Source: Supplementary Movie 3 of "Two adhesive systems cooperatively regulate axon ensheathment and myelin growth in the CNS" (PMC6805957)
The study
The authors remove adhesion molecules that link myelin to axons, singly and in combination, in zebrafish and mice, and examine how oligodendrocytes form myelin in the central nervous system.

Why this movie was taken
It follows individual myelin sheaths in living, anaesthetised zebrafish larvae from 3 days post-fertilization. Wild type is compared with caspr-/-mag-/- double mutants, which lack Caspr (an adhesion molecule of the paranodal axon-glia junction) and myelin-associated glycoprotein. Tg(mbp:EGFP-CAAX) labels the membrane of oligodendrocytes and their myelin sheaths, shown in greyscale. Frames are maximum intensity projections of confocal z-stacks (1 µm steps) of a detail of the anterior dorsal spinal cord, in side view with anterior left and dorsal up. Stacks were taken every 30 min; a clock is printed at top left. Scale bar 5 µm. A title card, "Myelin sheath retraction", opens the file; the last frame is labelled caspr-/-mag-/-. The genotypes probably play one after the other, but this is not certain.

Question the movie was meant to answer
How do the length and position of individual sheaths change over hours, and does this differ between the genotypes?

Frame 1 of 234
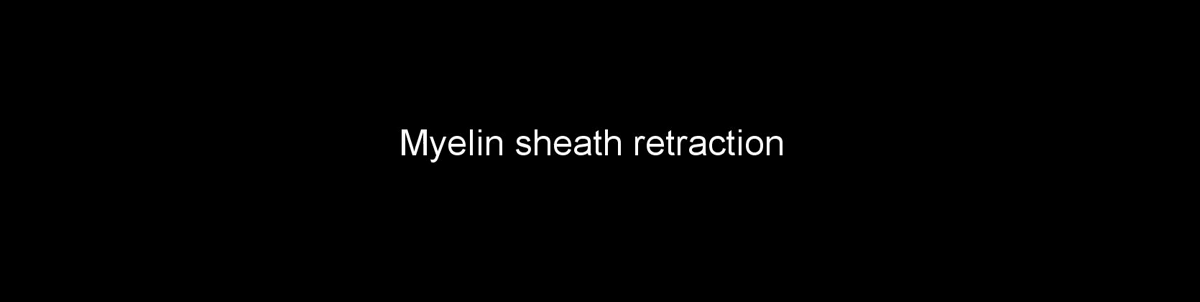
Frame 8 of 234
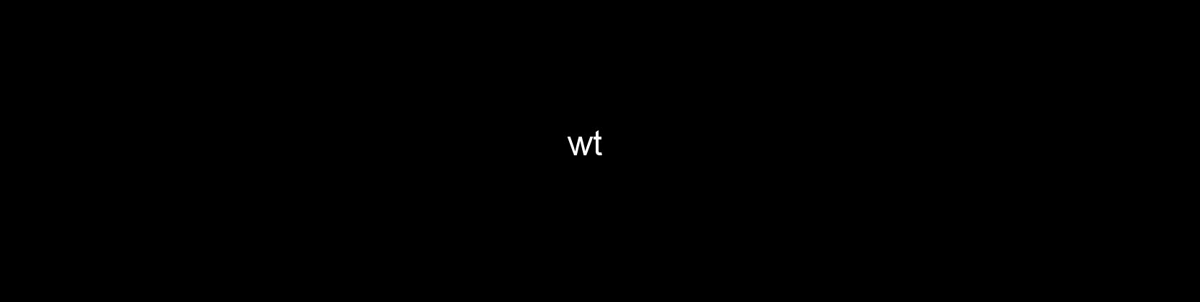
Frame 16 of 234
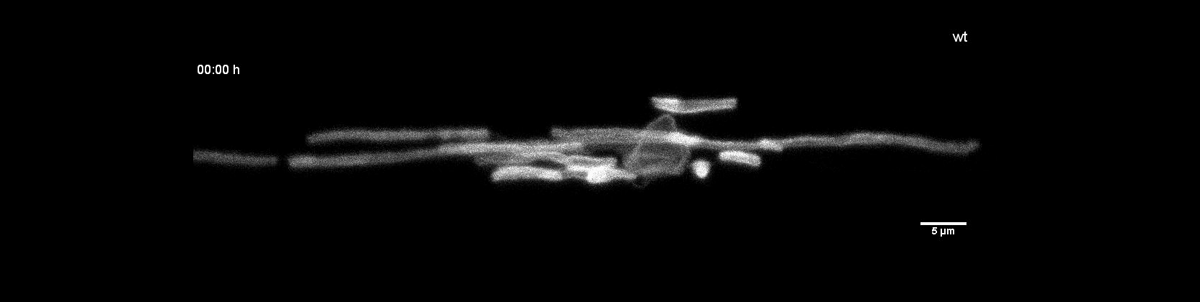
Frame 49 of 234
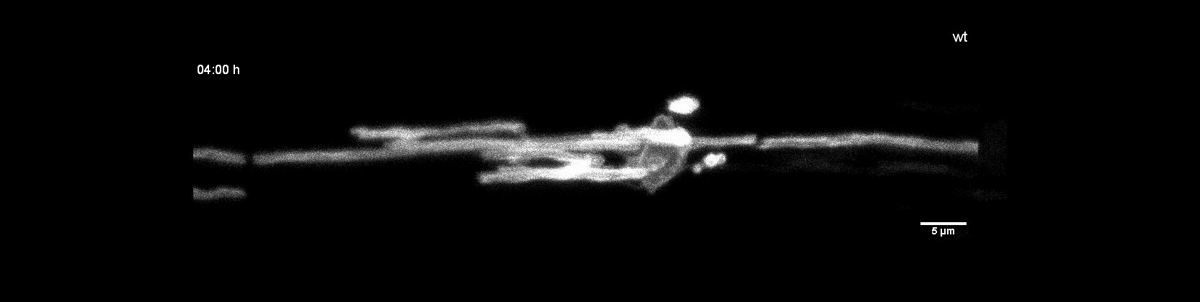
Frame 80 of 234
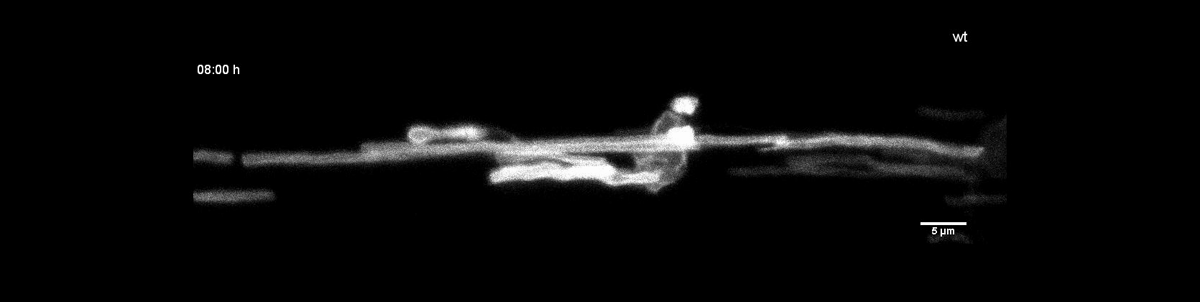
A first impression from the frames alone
Wild-type sheath losses start in one early burst, not evenly through the recording. Seen: the short posterior sheath collapses at about 1-3 h, the dorsal 9 µm sheath at 2-4 h, the sheath over the soma at 3-4 h, and the dorsal anterior sheath turns from growth to retraction at 3-4 h. A bright mass just anterior to the soma also becomes a small ring-like body at about 2-3.5 h. Over the next ten hours these remains are cleared, but no other sheath clearly belonging to this cell starts to collapse. Inference: a cell-wide signal, such as a calcium event, loss of axonal activity or the end of a sheath-forming period, may trigger pruning together. The earlier idea of choice made sheath by sheath would then explain which sheaths are lost, but not when.

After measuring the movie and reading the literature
Early sheath losses in one cell, not general
In one of three wild-type recordings the three sheath losses whose start could be seen all began within the first four hours, but in the other two recordings losses also began later, so three events in one cell do not show a shared "prune now" signal.

The test this idea needs, onset times of many sheaths in single cells of known age, cannot be run on these movies. The nearest available test, a repeat in the paper's other wild-type recordings, failed in 2 of 2.

Young oligodendrocytes make more sheaths than they keep. The first reader noticed that in one wild-type cell the losses seem to start together in the first four hours, and suggested a cell-wide signal.

The losses are real. The dorsal posterior sheath grows to about 10 µm by 1.5 h, starts shortening at 2 to 2.5 h and is a bright lump by 4 h. The dorsal anterior sheath's front end advances until 3 h and then reverses. The sheath over the soma condenses between 3 and 5 h. Drift and brightness changes cannot produce this. I saw no clear later collapse of a main-cell sheath, though crowding could hide one.

The burst is weaker than described. The short posterior sheath and the bright mass anterior to the soma were already bright at time zero, so only three of five onsets can be dated. Under an even spread, three in the first 4 h has p = 0.02, and three in any 2 h window p = 0.05, with the window picked after seeing the data.

Growth continues during the losses: the posterior end of the dorsal anterior sheath grows for about three hours after its other end reverses. In Movie 1 wild type, six dated losses run from about 3.5 to 12.5 h. Movie 2 wild type has two at 1 to 2 h and one at about 6.5 to 7 h. Seven mutant shortenings run from 0 to about 9 h.

Some evidence leans the other way. The three onsets are closer than chance; Movie 2 is early-weighted; and the paper's 15 plotted wild-type retractions all seem to begin in the first half of the recordings (Supplementary Fig. 3c). That figure also shows this very cell (3b), but pools cells and does not discuss timing within one.

Earlier work describes a phase of gain and loss followed by stabilisation (PMC10198724), and single cells growing and retracting different sheaths at once (PMC6912162). What remains new is the close timing of three onsets in one cell.

The best reading, an inference, is sheath-by-sheath loss near the end of that phase; chance is the next. Local control, falling risk with age and any shared trigger are all untested here.

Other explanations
Chance under a constant rate (about 20%). For: three onsets only, post-hoc window, selected field, Movie 1 losses spread over 9 h. Against: p 0.02 to 0.05.
Cell-wide trigger, such as calcium or loss of activity (about 8%). For: two onsets within one or two 30 min frames at 3 to 3.5 h in well separated sheaths. Against: onsets range from before 0 h to 3.5 h; one end of a retracting sheath still grows; 0 of 2 other wild-type recordings repeat it. No calcium or activity readout.
Stress at the start of imaging (about 7%). For: early here; Movie 2 has two onsets at 1 to 2 h; some mutant sheaths shorten by 2 h; the paper's plotted onsets fall in the first half. Against: some losses were under way at frame 1; Movie 1 has late losses in the same kind of recording; most sheaths keep growing.
Display or focus artefact: rejected. A stable posterior sheath brightens from 122 to about 160 over the first 2 to 3 h, then is flat until it dims after 11 h; that cannot shorten a sheath. Registered drift is within about 4 px.

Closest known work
Nearest: PMC10198724 (eLife 2023, opened). Zebrafish oligodendrocytes gain sheaths over about 4 to 8 h, lose about 75% of attempts before the peak, then enter a stabilisation phase with no new sheaths from 3 to 4 dpf; Fig. 5F plots losses per frame. Same: loss belongs to a limited phase of a cell's life. Differs: averaged over cells aligned to peak; no within-cell clustering test in the passages read.
PMC6912162 (Dev Cell 2019, opened): single wild-type cells form, grow and retract sheaths at the same time, about 2.8 axonal retractions per cell in 15 h; the authors infer local control. Same: number of losses and mixed behaviour. Differs: no onset-timing test in the passages read.
PMC8144722 (review, opened) cites sheath retraction work including Baraban 2018 and Krasnow 2018. Baraban 2018 (PMC5742537) could not be opened.
Left as new: only the close timing of three onsets in one cell, which is not established as more than chance.

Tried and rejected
Spliced or repeated frames, brightness, saturation and a reference sheath, drift by registration: none explains the losses. A blob tracker found the dorsal posterior collapse and left one mutant control sheath steady (44 to 48 px for nearly all frames), but two other mutant controls fluctuated, it failed on the saturated short posterior sheath, and it merged several Movie 1 and mutant sheaths with neighbours; those onsets rest on viewing. The Movie 2 and soma-sheath onsets are by eye only. Searches for coordinated sheath loss within a cell found no direct test. Movies 4 to 7 are electron microscopy and cannot test timing.

